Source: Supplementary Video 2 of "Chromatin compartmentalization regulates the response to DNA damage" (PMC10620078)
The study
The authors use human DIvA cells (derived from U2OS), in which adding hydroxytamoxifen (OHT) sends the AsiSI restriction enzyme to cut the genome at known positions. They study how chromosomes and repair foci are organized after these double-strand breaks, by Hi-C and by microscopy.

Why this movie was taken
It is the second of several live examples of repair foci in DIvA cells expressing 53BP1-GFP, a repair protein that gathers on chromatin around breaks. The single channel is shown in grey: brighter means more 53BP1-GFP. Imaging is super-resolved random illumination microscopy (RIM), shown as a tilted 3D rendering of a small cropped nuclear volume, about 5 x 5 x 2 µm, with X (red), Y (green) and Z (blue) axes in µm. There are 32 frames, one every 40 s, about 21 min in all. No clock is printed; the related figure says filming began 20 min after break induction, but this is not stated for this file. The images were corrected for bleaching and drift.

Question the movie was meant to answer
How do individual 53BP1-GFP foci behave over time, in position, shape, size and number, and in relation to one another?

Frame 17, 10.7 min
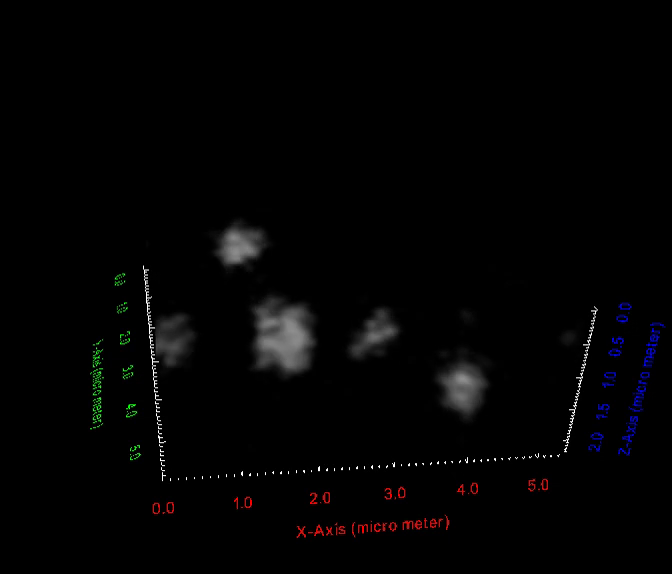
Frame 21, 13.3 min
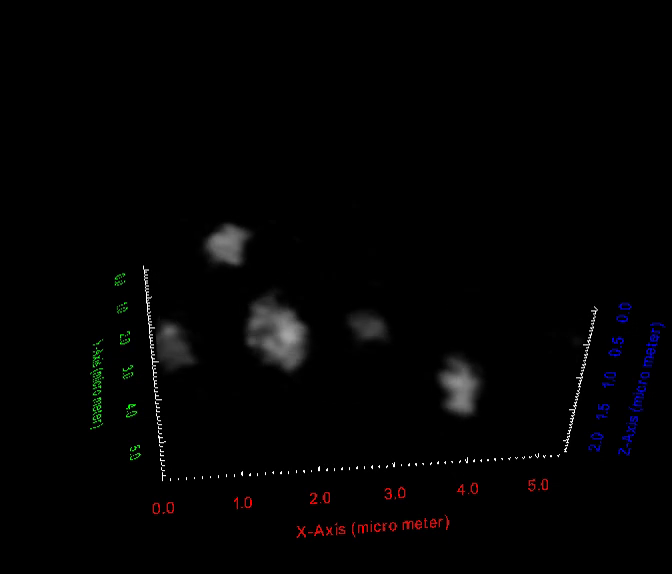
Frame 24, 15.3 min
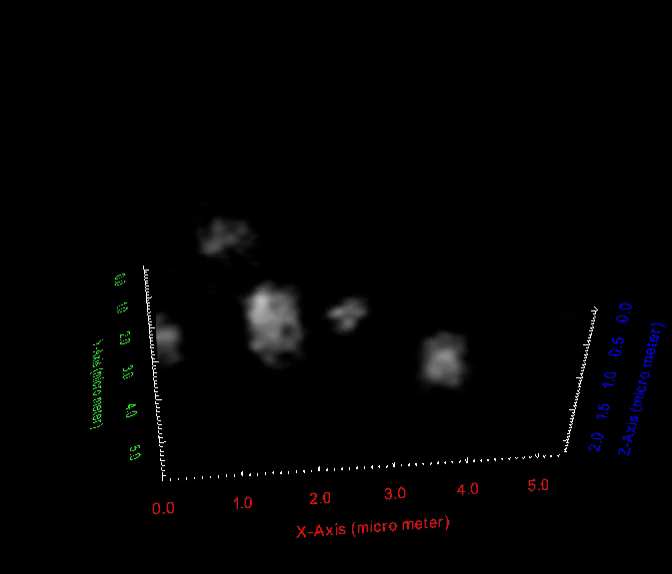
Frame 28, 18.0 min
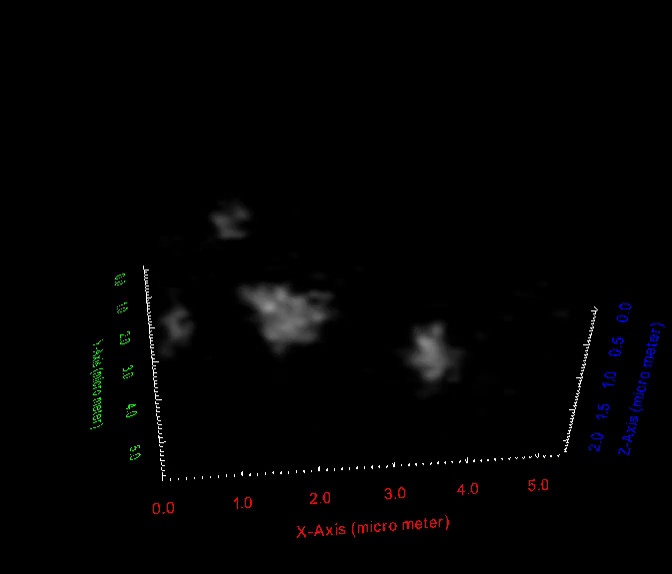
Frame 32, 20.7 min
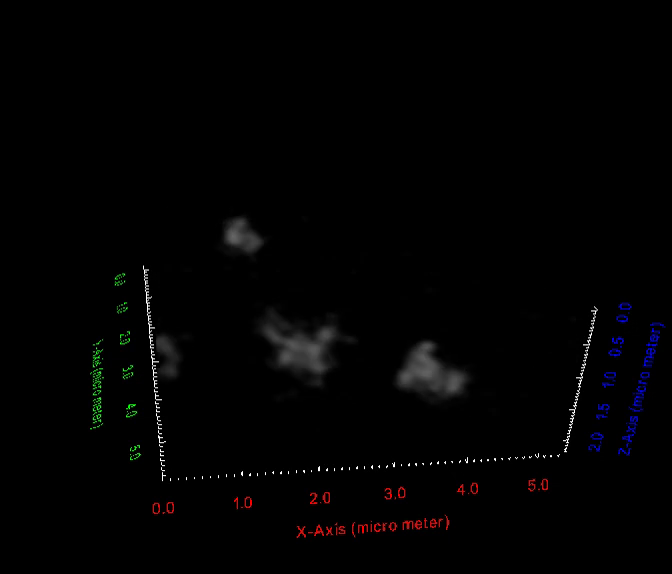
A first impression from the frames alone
Likely coalescence preceded by both bodies reshaping toward each other. Seen: the largest domain is upright at 15.3 min. By 16.0-16.7 min it has become a slanting body, while the lone focus spreads and opens into two arms. At 17.3 min the lone focus is no longer separate and ragged fingers of 53BP1 occupy the former gap; by 18.0 min these are one broad body. My notes found a combined signal close to the sum of the two bodies. Inference: flexible marked chromatin from both domains may make contact through extended arms, rather than two compact bodies colliding. Known from other work: damaged domains can cluster with ATM's help, and 53BP1 oligomerises. Caveats: the joining fell between frames, the largest domain also slanted at 4.0 and 7.3 min without merging, and loss of the lone focus in depth remains possible.

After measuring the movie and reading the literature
Two repair foci appear to join, without reaching
In one filmed event, a small cluster of the repair protein 53BP1 appears to join a larger one within 40 seconds, and measurement does not show the two reaching toward each other first, though contact in depth could not be tested.

Two limits first. The file is one tilted projection, so the 3D gap, the test that joining needs, could not be run. No control movie without breaks or with an inhibitor exists in this set, so cause is untested.

After the genome is cut, 53BP1 coats the chromatin around breaks, and coated domains can merge. The first reader saw a small lone focus join the largest domain near 17 min, and proposed that both bodies first reshaped toward each other so that arms made contact.

The joining holds in projection, in one event. The lone focus is traceable up to frame 26 and absent in the last six frames. As it vanishes, the large domain's x-spread leaves its earlier range (14.3 ± 0.8 px) and stays at 18-22 px in six of six frames. New signal lies where the focus had been, reaching 36-46k by frames 28-29 against 42-61k for the focus beforehand. Simple loss in depth does not predict that. Against it, only 18k is there at frame 27 and 3k by frame 32. Summed signal, on which the first reader leaned, cannot decide: the focus holds about 15% of the pair, and the sum fell by more than that one frame earlier. A similar pair in Video 1 looks joined, separate and joined again, and two bodies in Video 3 keep a dark seam. I put physical joining at about 75%.

The reshaping does not hold as described. The domain slants, but its axis stays 51 degrees off its partner, and similar tilts earlier led nowhere. Its reach toward the partner at frame 26 is marginally its highest, yet average among its own directions. The focus opens into two arms, but reaches farther away from the domain than toward it. The gap had closed to 26 px by displacement of the focus while the domain was upright. Fingers appear with the joining, not measurably before. An arm lasting under 40 s cannot be excluded.

The same measurement does find a reach in Video 6, for two frames before joining. Counting the present event, that is clear in one of five measured events, transient in one and absent in three. Reaching was not a general prelude in those five.

The paper reports fusion of these foci and often irregular products. Other work saw 53BP1 foci pair by movement and amorphous foci change shape continually. The simplest reading is a known kind of fusion between restless domains. Whether arms predict fusion is a question for the raw stacks; this event gives it no support.

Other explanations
1. Overlap in projection, or apposition without merging (about 18%). For: screen height mixes Y and Z; two lobes at 29; the Video 3 seam and the reversible Video 1 pair. Against: the two remain one object for 6 of 6 frames although neighbours move several pixels per frame; not a depth test.
2. The lone focus leaves in depth while M changes shape on its own (about 7%). For: its signal varied from 14k to 74k over frames 10-26; other bodies appear from nothing at 2-4 and 8-10. Against: the abrupt gain in M's width on the correct side, never seen in frames 9-26.
3. Arms make first contact (a sub-model of the joining, about 15%). For: fingers in the gap at 27; a shoulder before joining in Video 6; a thin thread in Video 1 frame 26. Against: no directed reach at 24-26, and the focus's longest arm points away; clear in only 1 of 5 measured events; the Video 1 thread was not followed by joining in the next frames seen (27-31). An arm lasting under 40 s would be missed.
4. Rendering or bleaching artefact (under 3%; overlaps the others). Field signal falls by 31-32, after the joining; no repeated frames.

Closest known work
Nearest: PMC10620078 (source; opened in passages and figures): same movie set, fusion and unrounded products; differs in that pre-contact shape is not analysed in what I read. PMC5290537 (opened in passages): live 53BP1 foci pair by moving, more than 93% of pairings, over 85% from within 2 µm; radiation damage in other cells, no arms mentioned in what I read. PMC12461648 (opened in passages): amorphous 53BP1 foci change shape and move while compact ones stay still, so changing arms are normal without fusion; cites frequent fusion and rare fission. PMC10104780 (search result only): actin-dependent clustering of breaks. What is left as new from this event: nothing positive. In seven searches I found no paper testing whether arms precede fusion, which is a limited search.

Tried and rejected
Summed signal as proof of joining: rejected, because frame-to-frame changes exceed the lone focus's share. Position against the two neighbours: wanders before the event, not decisive. The threshold 35 reference values from frame 14 were ignored because the right-hand neighbour was mis-tracked. First directed-reach run in Videos 5 and 6 merged foci with the box lines and was discarded; in the rerun Video 5 tracking jumped to another body and was not used. The rerun's Video 6 direction before frame 39 used an assumed partner position.

